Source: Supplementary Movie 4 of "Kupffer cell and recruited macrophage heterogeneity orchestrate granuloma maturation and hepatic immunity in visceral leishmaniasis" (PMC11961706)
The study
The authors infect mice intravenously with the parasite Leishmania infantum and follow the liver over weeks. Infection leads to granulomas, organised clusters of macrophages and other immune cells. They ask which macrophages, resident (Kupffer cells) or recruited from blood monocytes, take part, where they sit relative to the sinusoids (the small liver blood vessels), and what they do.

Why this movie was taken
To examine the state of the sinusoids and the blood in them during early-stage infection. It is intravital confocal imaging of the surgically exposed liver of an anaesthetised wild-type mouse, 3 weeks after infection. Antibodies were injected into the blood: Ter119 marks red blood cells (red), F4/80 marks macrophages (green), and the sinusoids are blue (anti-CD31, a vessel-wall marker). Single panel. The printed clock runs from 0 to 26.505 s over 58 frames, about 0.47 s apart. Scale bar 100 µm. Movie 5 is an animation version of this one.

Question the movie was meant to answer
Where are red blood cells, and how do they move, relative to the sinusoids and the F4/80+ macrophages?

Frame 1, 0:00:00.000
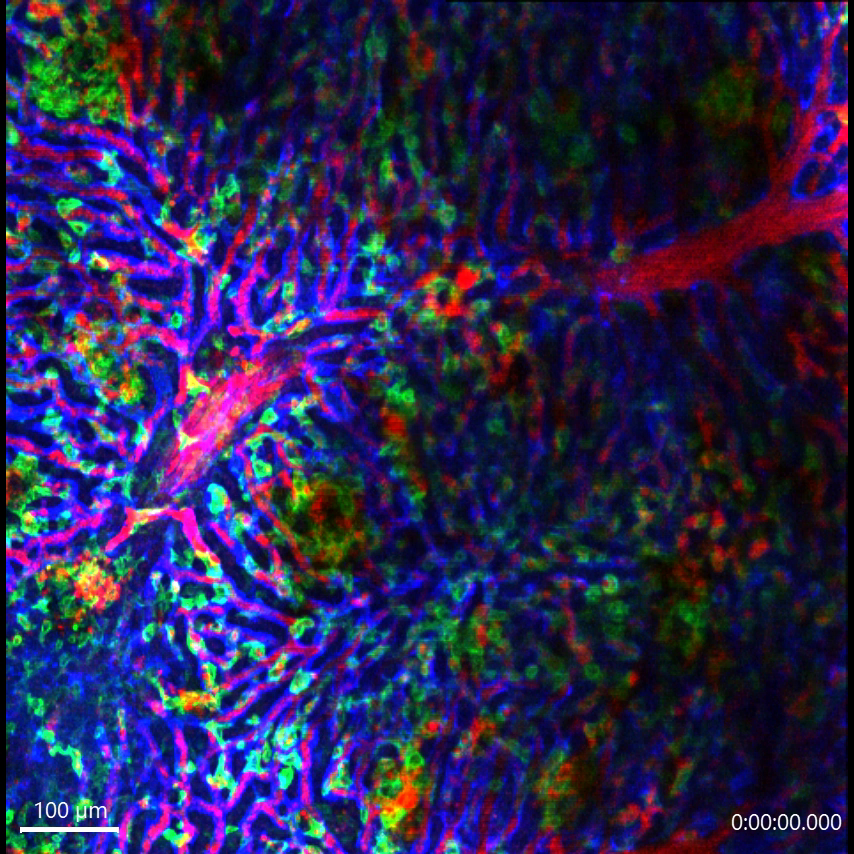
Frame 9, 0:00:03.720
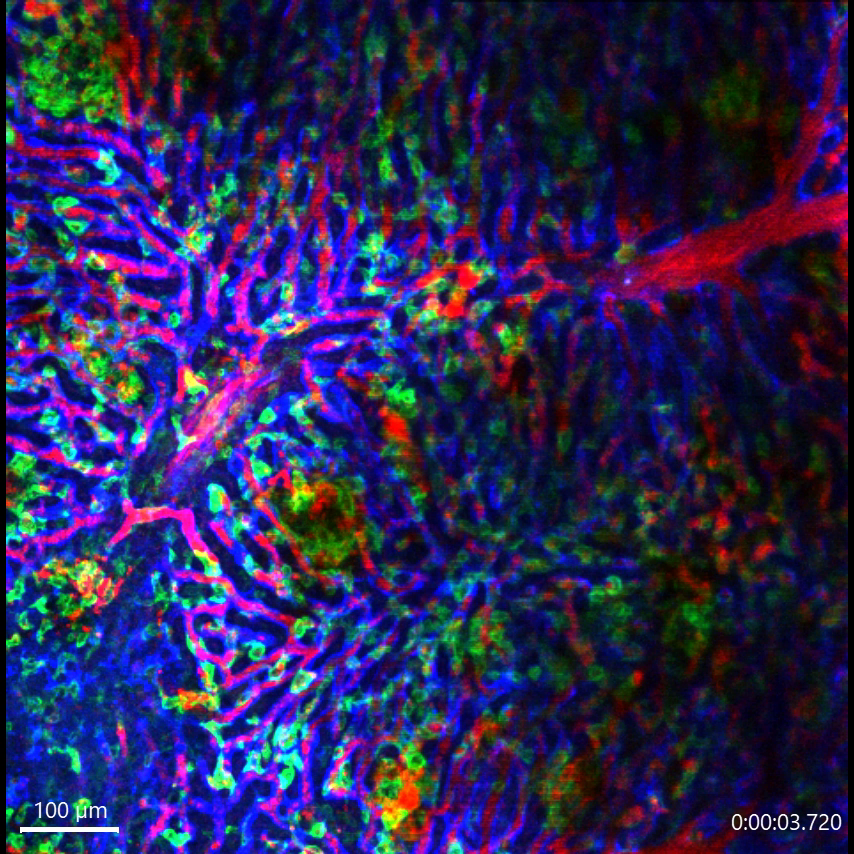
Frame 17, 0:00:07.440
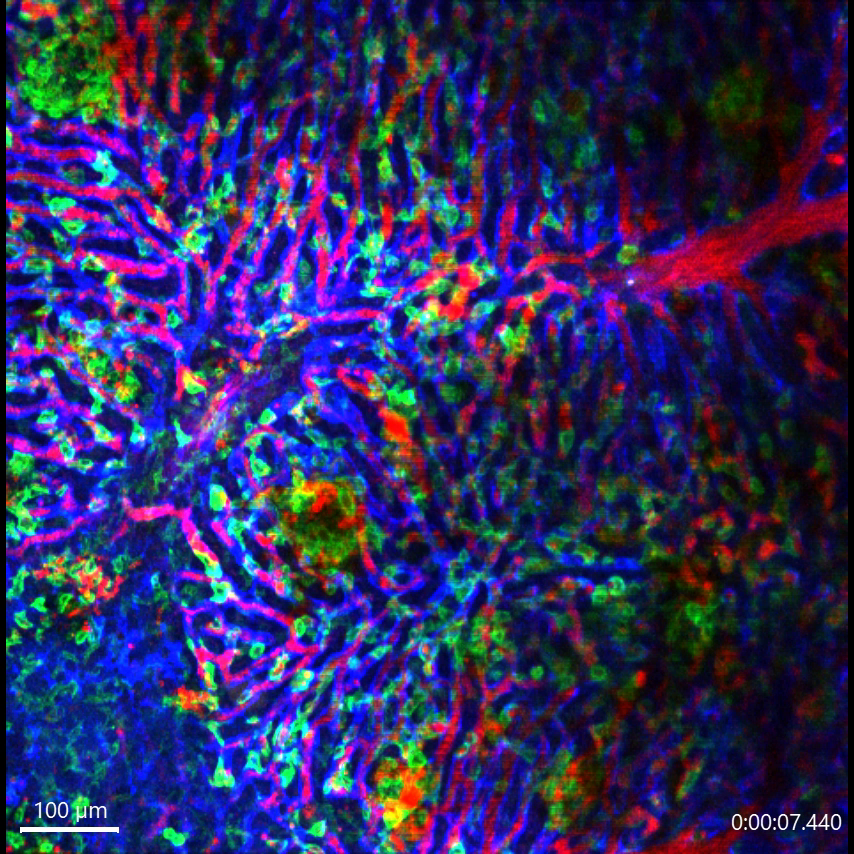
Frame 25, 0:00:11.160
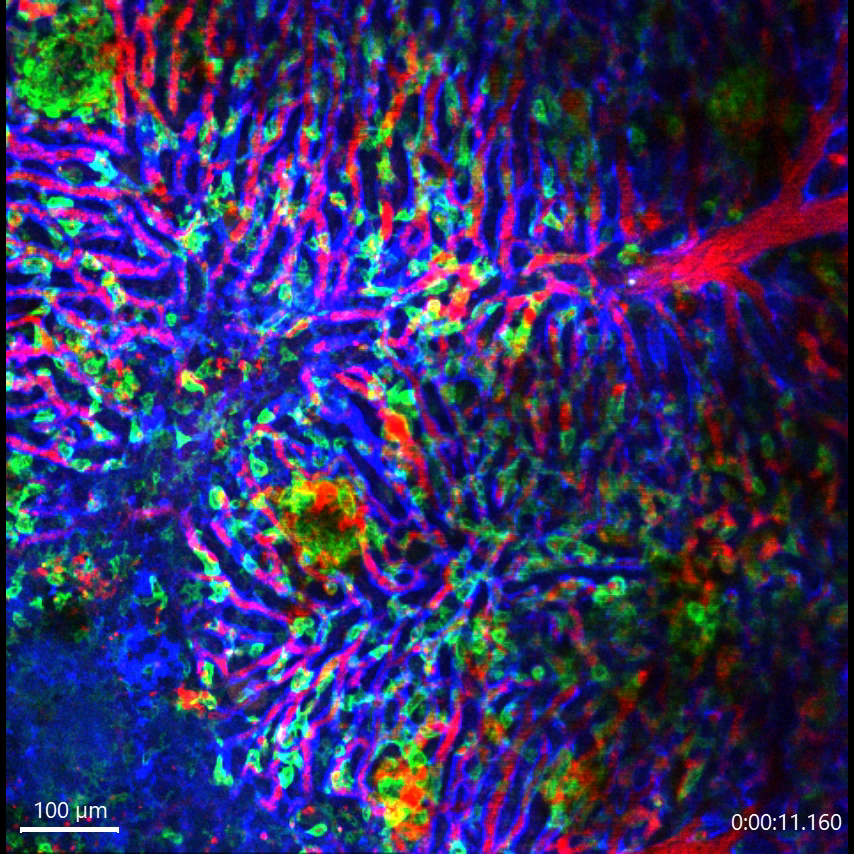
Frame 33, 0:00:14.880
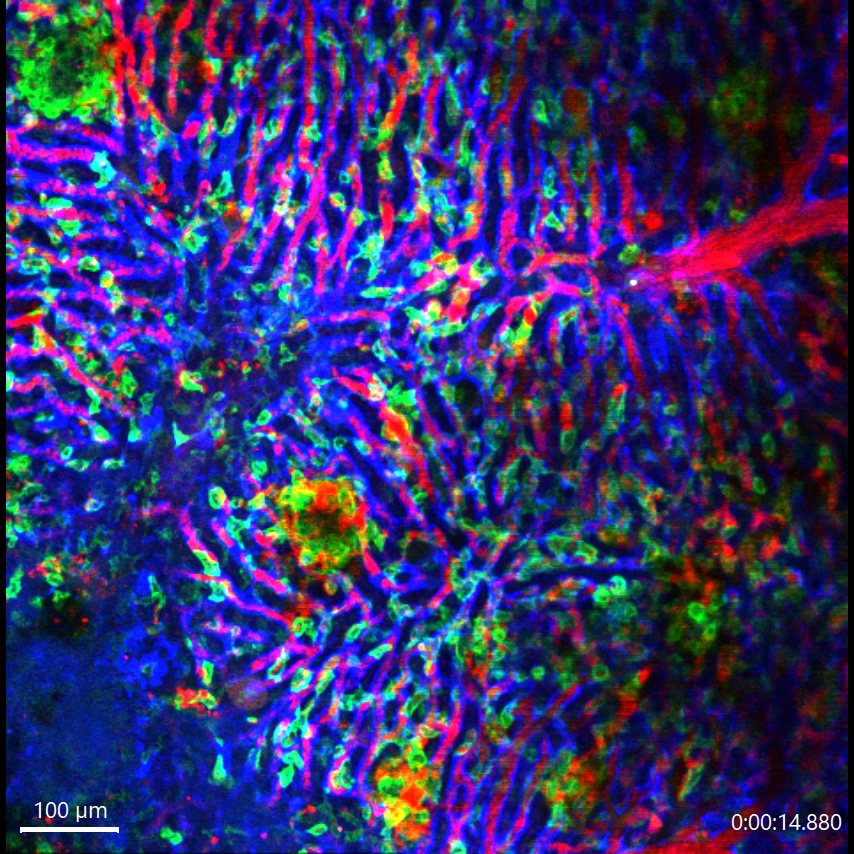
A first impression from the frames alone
Fixed Ter119+ cells in macrophage clusters could be local erythropoiesis, not only caught blood. Frames: Ter119+ masses lie among F4/80+ cells and keep their places for 26.5 s while blood moves in vessels nearby. In the left-edge cluster the Ter119 looks granular, like packed small cells among F4/80+ cells. Knowledge: Ter119 marks late erythroblasts as well as mature red cells, and F4/80+ macrophages form the centre of erythroblastic islands. Infection and anaemia can drive blood formation in mouse liver. Inference: some clusters may be nurseries for red cells, an explanation the notes did not consider alongside trapping, adhesion and engulfment. Cell size and nuclei cannot be judged here, and most of the signal may still be mature red cells.

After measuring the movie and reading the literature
Still red cells in liver clusters: nursery unproven
In one infected mouse liver, red-cell-marker material sits still for seconds inside clusters of macrophages, but none of the four clusters shows a sign that it is new red cells being made rather than old or trapped red cells being held or eaten.

The decisive tests for a red-cell nursery, namely nuclei, CD71, transfused labelled cells and uninfected liver, cannot be run on these files. Evidence specific to erythropoiesis was found in 0 of 4 named clusters.

What is seen: in 4 of 4 places Ter119 lies among F4/80+ cells with steady frame-to-frame texture (lag 1 correlation 0.92-0.95), whereas the wide vessel, where blood streams, gives 0.21. Sideways drift is at most 2 px.

Limits: the longest lag tested was 4.65 s within a 10.7 s window, so '26.5 s' is not established. In early frames the left-edge cluster scored 0.32 at lag 8, below narrow sinusoids. It loses about two thirds of its red signal as it leaves focus. Narrow filled sinusoids score almost as high as the clusters, 0.67-0.90 against 0.82-0.90 at lag 10, so the measure does not make clusters special. The four places may also not be one phenomenon: CD31 over static Ter119 is low in the big and lower clusters (35, 24) but high in the clump (159; left edge not measured), where vessel-shaped segments suggest slow blood. Movie 6 repeats steady Ter119 in 3 of 3 granuloma boxes.

Granules in the four clusters measure about 6-8 px, isolated spots about 5. The difference slightly favours larger or merged cells, but a flowing 6-week vessel gives 7.4, and blur and clipped display values explain it equally.

Explanation: mature red cells held, cleared or stranded predict all this; I judge that about 80% likely as the main source. That the cells are mature, engulfed or carried is untested, and no uptake event was identified. Antibody-induced capture is an added inference. Erythropoiesis in at least one of the four clusters is about 8-10%.

The source paper already reports mostly stationary red cells in F4/80+ clusters at 3 weeks and granuloma areas at 6 weeks, explained by clearance, carriage or wall gaps. Supplementary Fig. 3a shows track gaps at granulomas. I found no mention of erythropoiesis by word search.

Nearest opened work elsewhere: splenic erythropoiesis and macrophage engulfment of erythrocytes in chronic disease in L. donovani mice; liver erythroblastosis in malaria; myeloid haematopoiesis in schistosome liver granulomas. What remains new is only a permissible, untested alternative reading of a published observation.

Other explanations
1) Local erythropoiesis: about 5% as the main source, about 10% that it contributes in at least one of these four clusters. Evidence specific to it: 0 of 4 clusters. For: Ter119 labels erythroblasts too (general knowledge); islands have a central macrophage; extramedullary erythropoiesis is shown in the spleen of L. donovani mice and in liver in mouse malaria; cluster granules are slightly larger than isolated spots. Against: retention predicts the same pixels; the flowing 6-week vessel gives similar blob sizes; in a BALB/c L. donovani model blood measures were not significantly lowered at 12 weeks and anaemia with high erythropoietin was reported at 24 weeks (another species and strain); i.v. antibody should reach cells outside vessels less well (inference).
2) Slow or stalled blood inside sinusoids: about 65% for the clump (CD31 159; vessel-shaped segments); less likely for the big and lower clusters (CD31 35 and 24).
3) Leak from damaged vessels: about 10%. The paper reports no apparent damage and no flow in granulomas, but suggests wall gaps may admit red cells.
4) Bleed-through or autofluorescence: may add to the yellow overlap; not the whole signal, since the top-left F4/80 cluster is bright green (143) with low red (45) at frame 58.
5) Change of focus or depth: explains the fading and brightening of clusters, not that Ter119 is there.
Percentages overlap because rival 2 also involves mature red cells.

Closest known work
Nearest: PMC11961706 (source, opened in passages): the same static red cells in the same movies, explained by clearance and redistribution. What is left as new is only the untested suggestion that some are erythroblasts.
PMC6305626 (opened in passages): C57BL/6, L. donovani; erythroblasts increased in spleen, marrow erythropoiesis repressed at day 28. Differs in organ and species of parasite.
PMC4778860 (opened in passages): BALB/cA, L. donovani, 24 weeks; macrophages containing erythrocytes, mainly spleen. Supports the clearance rival; differs in organ and time.
PMC3606219 (opened in passages): hamster; anaemia with altered erythropoiesis in marrow and spleen.
PMC6988251 (opened in passages): malaria induces liver erythroblastosis in mice, by gene expression. Differs in infection.
PMC9453041 (opened in passages): haematopoiesis in mouse liver schistosome granulomas, described as myeloid.
PMC9045295 (opened, word search only): liver and spleen RNA-seq in L. infantum and L. donovani; only an introduction passage on human blood signatures was returned, so its gene tables were not checked.
My searches (open PMC titles and abstracts only) did not find erythropoiesis in Leishmania liver granulomas; that is a weak negative.

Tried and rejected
Temporal minimum/mean as a stasis test: rejected because the flowing wide vessel passed as static. Pixel coefficient of variation: unreliable where saturated. Local texture correlation: passes the wide-vessel control but does not separate clusters from narrow sinusoids, so it supports stillness and not specificity. Blob size as an erythroblast test: not discriminating. Uninfected control: none with Ter119. Full-length (frame 1 to 58) correlation: not run, and the depth change would confound it. Left-edge CD31: not measured. A check failed on import and a check was an imports-only test.

